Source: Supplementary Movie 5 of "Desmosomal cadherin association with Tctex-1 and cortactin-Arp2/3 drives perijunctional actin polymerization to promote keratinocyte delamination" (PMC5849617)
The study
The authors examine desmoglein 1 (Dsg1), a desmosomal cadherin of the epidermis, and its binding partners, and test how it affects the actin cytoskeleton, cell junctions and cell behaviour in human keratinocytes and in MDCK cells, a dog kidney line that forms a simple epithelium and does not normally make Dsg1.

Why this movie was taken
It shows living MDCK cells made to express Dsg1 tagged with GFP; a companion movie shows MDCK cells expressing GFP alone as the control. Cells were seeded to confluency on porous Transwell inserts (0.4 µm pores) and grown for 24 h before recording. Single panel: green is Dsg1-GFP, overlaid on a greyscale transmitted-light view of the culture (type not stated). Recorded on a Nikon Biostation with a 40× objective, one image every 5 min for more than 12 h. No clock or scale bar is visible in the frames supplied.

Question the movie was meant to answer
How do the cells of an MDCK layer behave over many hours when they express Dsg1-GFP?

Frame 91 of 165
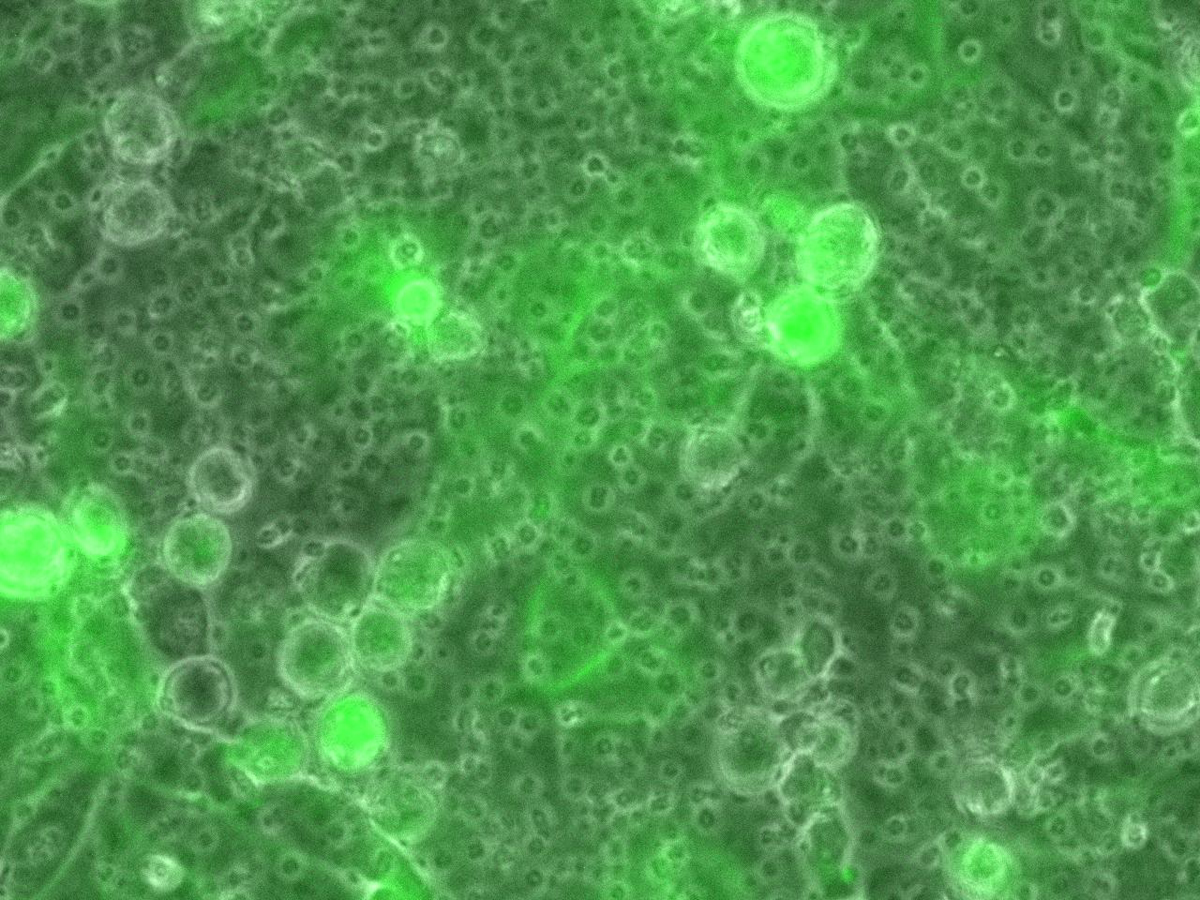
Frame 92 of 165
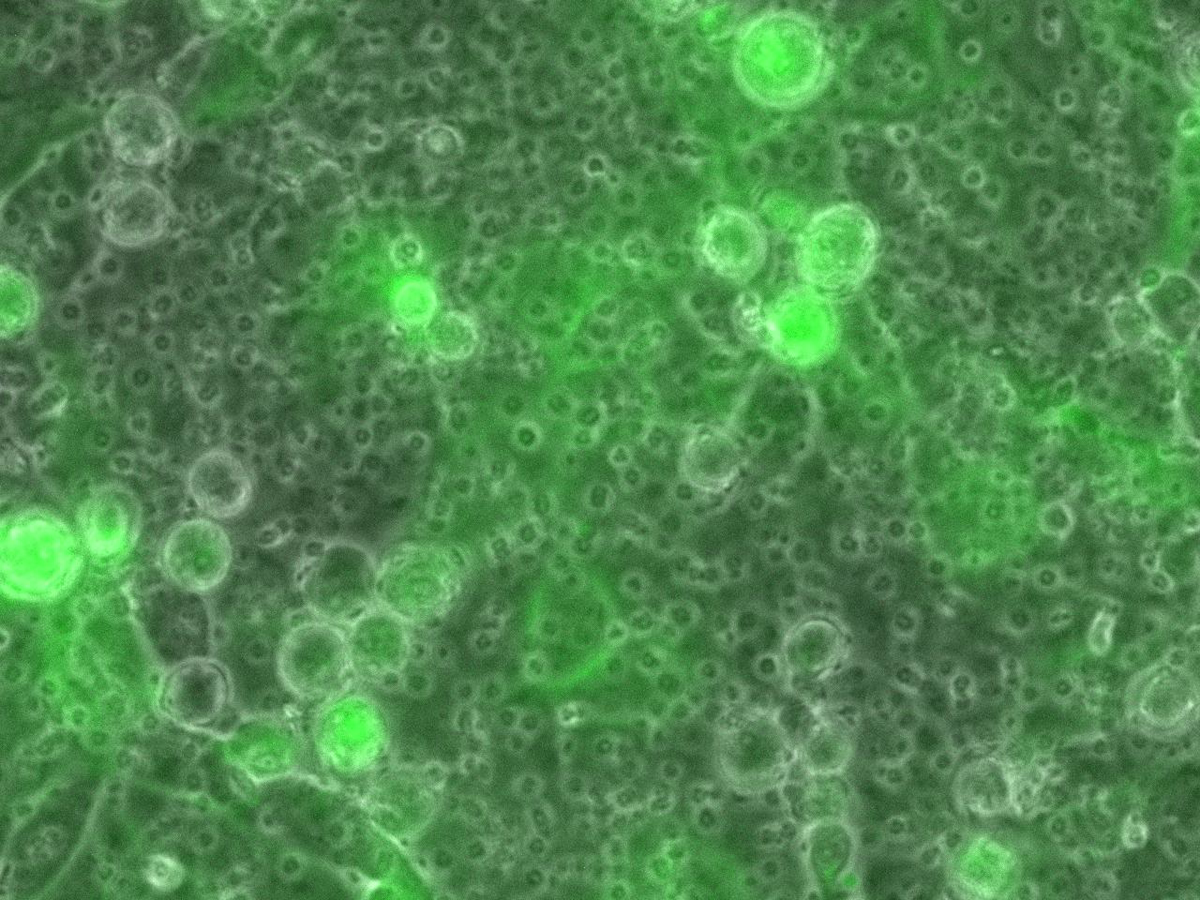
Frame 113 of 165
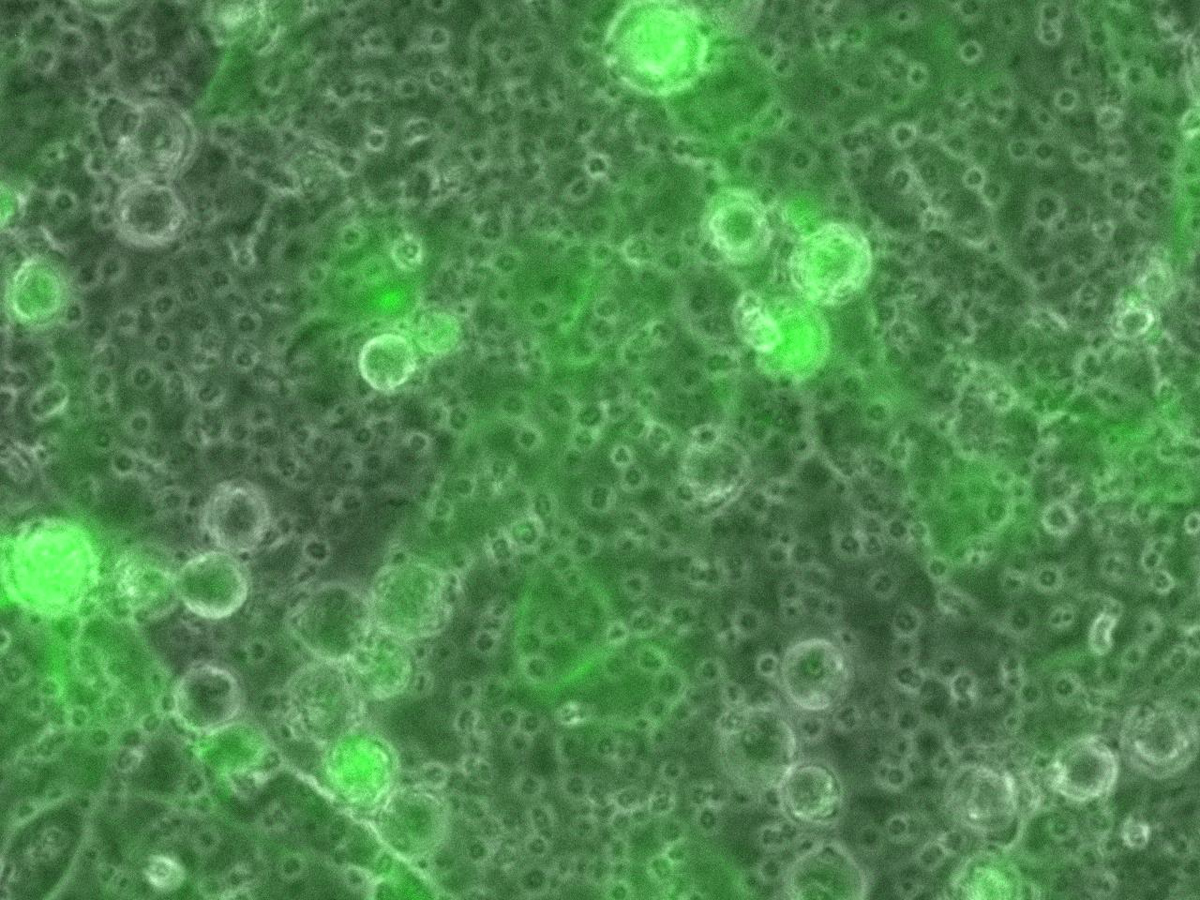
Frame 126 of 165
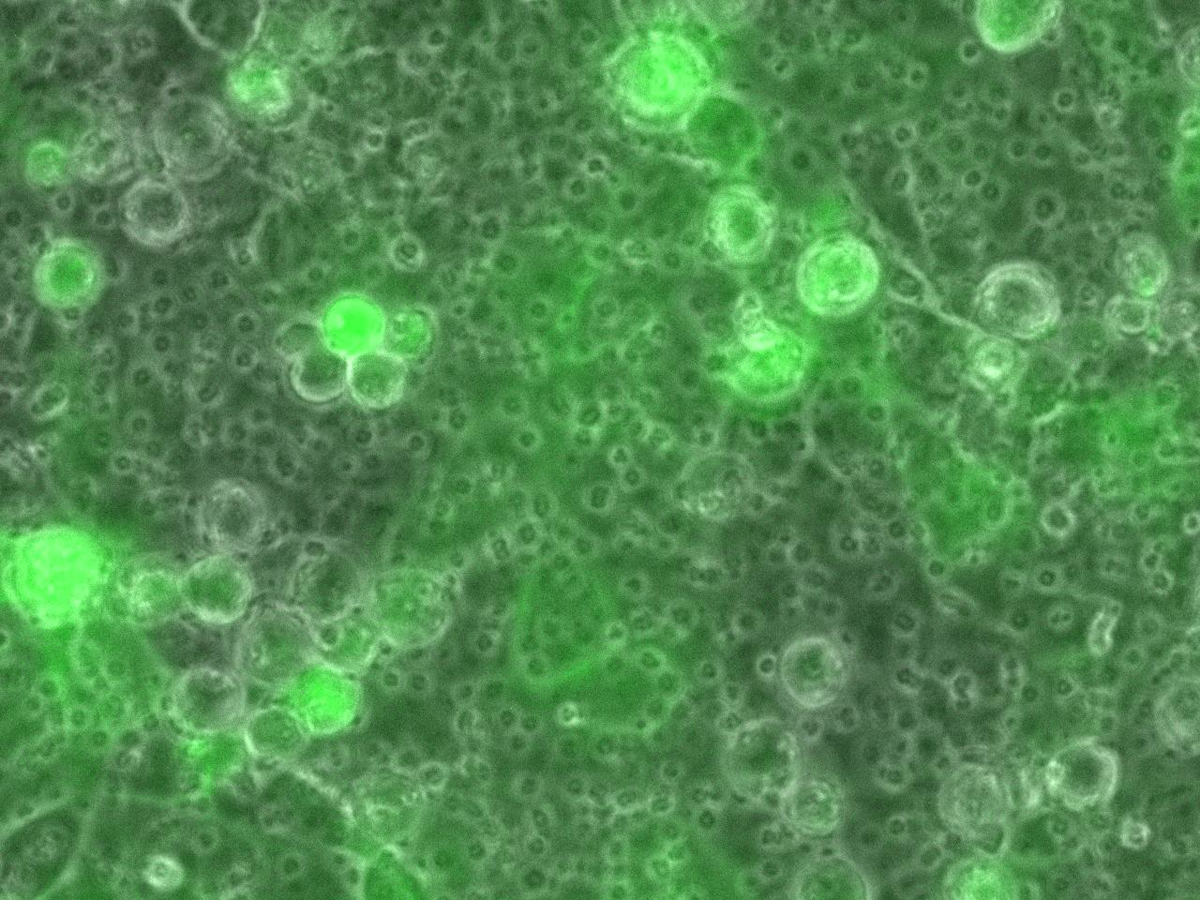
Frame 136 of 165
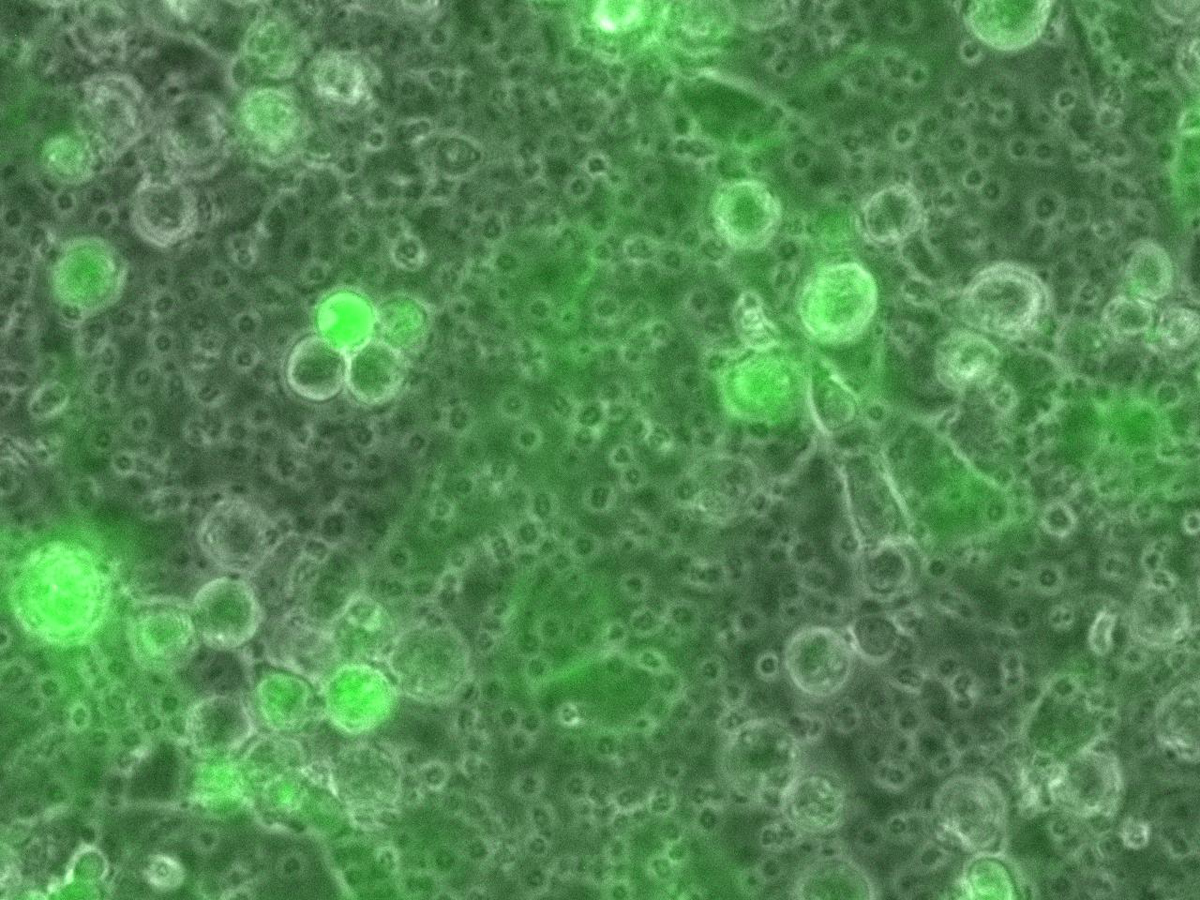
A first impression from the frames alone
Cells with almost no Dsg1-GFP leave too, suggesting a non-cell-autonomous effect. These rounded bodies have interiors no brighter, and sometimes darker, than their surroundings, while rounding should concentrate any label they carry. They are therefore probably very weak or non-expressing cells rounding in a layer with Dsg1-expressing neighbours. If so, Dsg1 could alter tension or adhesion across the layer, or expressers could displace non-expressers. Dark interiors also arise in transmitted light, so label level must be measured in the fluorescence channel alone.

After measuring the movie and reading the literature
A few cells without visible Dsg1 also leave
In a patchy kidney-cell layer where only some cells visibly make the skin adhesion protein Dsg1, about five of at least 45 cells that rounded up showed almost no Dsg1 signal, but whether their Dsg1-making neighbours caused this is untested.

The test that would decide whether Dsg1 acts on neighbours, a mosaic of marked wild-type and Dsg1-GFP cells, cannot be run on this movie. The nearest proxy went against the idea: nine dim cells that left were no closer to expressers than random dim places (p 0.72-0.84).

What the pixels do show is narrower. Dsg1 normally helps skin cells leave the basal layer, and in MDCK cells it makes a simple sheet shed cells. The overlay is the grey image plus fluorescence in green, so label can be read without the transmitted light. Of 45 rounded bodies at the end, 24 clearly carry label and 11 have no excess over their surroundings. Followed back in time, only four of 45 stay within 10 units of the field's darkest level; the lower-left cell is a fifth, at the moment it rounds. The clearest two, one in the upper left and one at middle left, show essentially no excess over 79 and 92 frames. At least one of the 11 had visible green earlier, so being dim at the end is not enough.

Of the three cells the first reader named, the lower-left one is dim when it leaves but later brightens among labelled neighbours; the lower-right sphere is nearly dark with a small steady excess of 2-4 units; and the quartet partner is not dark on this measure.

In the GFP control, far fewer cells round, and the one that clearly rounds in a dim area contains some GFP. Dim area is similar in the two movies by each one's own floor. Five against none or one, in one field each, is suggestive only. A weak expresser below detection or a generally stressed culture would look the same.

The paper counts suprabasal cells without regard to label (Fig. 7) and describes extruded Dsg1-expressing cells. Supplementary Fig. 8 shows uneven Dsg1 expression, no TUNEL signal and no rise in proliferation, but detached cells of all conditions have some cleaved caspase. The review file stresses mosaic expression and a threshold, and reads extrusion as a property of expressers. Unlabelled leavers are not mentioned.

Neighbour-dependent extrusion is known in MDCK mixtures (PMC4914932). What remains new is small: about five of 45 shed cells without visible Dsg1-GFP. Cause and mechanism are untested. Staining shed cells for Dsg1, rescoring the existing Flag stacks for negative suprabasal cells, and marked mosaics at several ratios would settle it.

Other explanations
R1. Weak expressers below detection, leaving cell-autonomously: about 30%. For: G-R is continuous; the lower-right sphere has a 2-4 unit excess. Against: nos. 8 and 36 show essentially no excess over 79 and 92 frames.
R2. General culture state (light damage, transduction stress, poor attachment): about 35%. For: one field per condition; rounding of both bright and dim cells accumulates across the field after about frame 33; strands and beading; no proximity effect. Against: Supplementary Fig. 8 shows no TUNEL staining and no visible cleaved caspase in total lysate; but detached cells do show a cleaved caspase band in all three conditions, so death of some shed cells is not excluded. These are Flag constructs in bulk, not this imaged field.
R3. Transmitted-light illusion: <5%, excluded by channel separation.
R4. Label lost from view by defocus or fading: about 15%. For: no. 25 was visibly green earlier and dim at frame 165. Against: nos. 8 and 36 stay dim for their whole tracks, and the lower-left cell was dim before rounding.
R5. Mitosis: <10%. Tracked dark bodies persist for about 30-92 frames without respreading.
R6. Glare hiding a truly dark quartet partner: unresolved.

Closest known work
PMC5849617 (opened, source): Dsg1 increases extrusion from a mosaic MDCK layer; attributes leaving to Dsg1-positive cells. What is left as new: a few shed cells have no visible Dsg1-GFP.
PMC4914932 (opened; nearest for mechanism): in mixed MDCK layers extrusion depends on neighbours, and YAP(5SA) cells can induce extrusion of surrounding v-Src or Ras cells; normal MDCK are the strongest winners. Differs in gene and in normal cells not being losers. What would be new: Dsg1-expressing cells displacing normal ones, not shown here.
PMC9171019 (opened): review, Dsg1 redistributes tension to drive delamination; passages read say nothing on Dsg1-negative neighbours.
PMC13684632 (listing only): tension heterogeneity from E-cadherin gain or loss drives elimination in skin.
PMC7349681 (listing only): review of extrusion and mechanical symmetry breaking.
Seven searches found no Dsg1 mosaic study scoring negative cells.

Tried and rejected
Proximity to expressers: null, nine events, p 0.72-0.84. Dependence on local label before rounding: none evident, mean percentile 0.45. Back-tracking cut the unlabelled list from 11 to 4 of 45, plus the lower-left body at emergence. Quartet partner: not upheld. Lower-left body brightens to 50 units by frame 120. Lower-right sphere keeps a 2-4 unit excess. Control: 3 of 5 bodies also <=3 by the ring measure, partly old or saturated objects. Transmitted-light illusion rejected; frame artefacts none. Not possible: Dsg1 stain, marked mosaics, replicate movie.

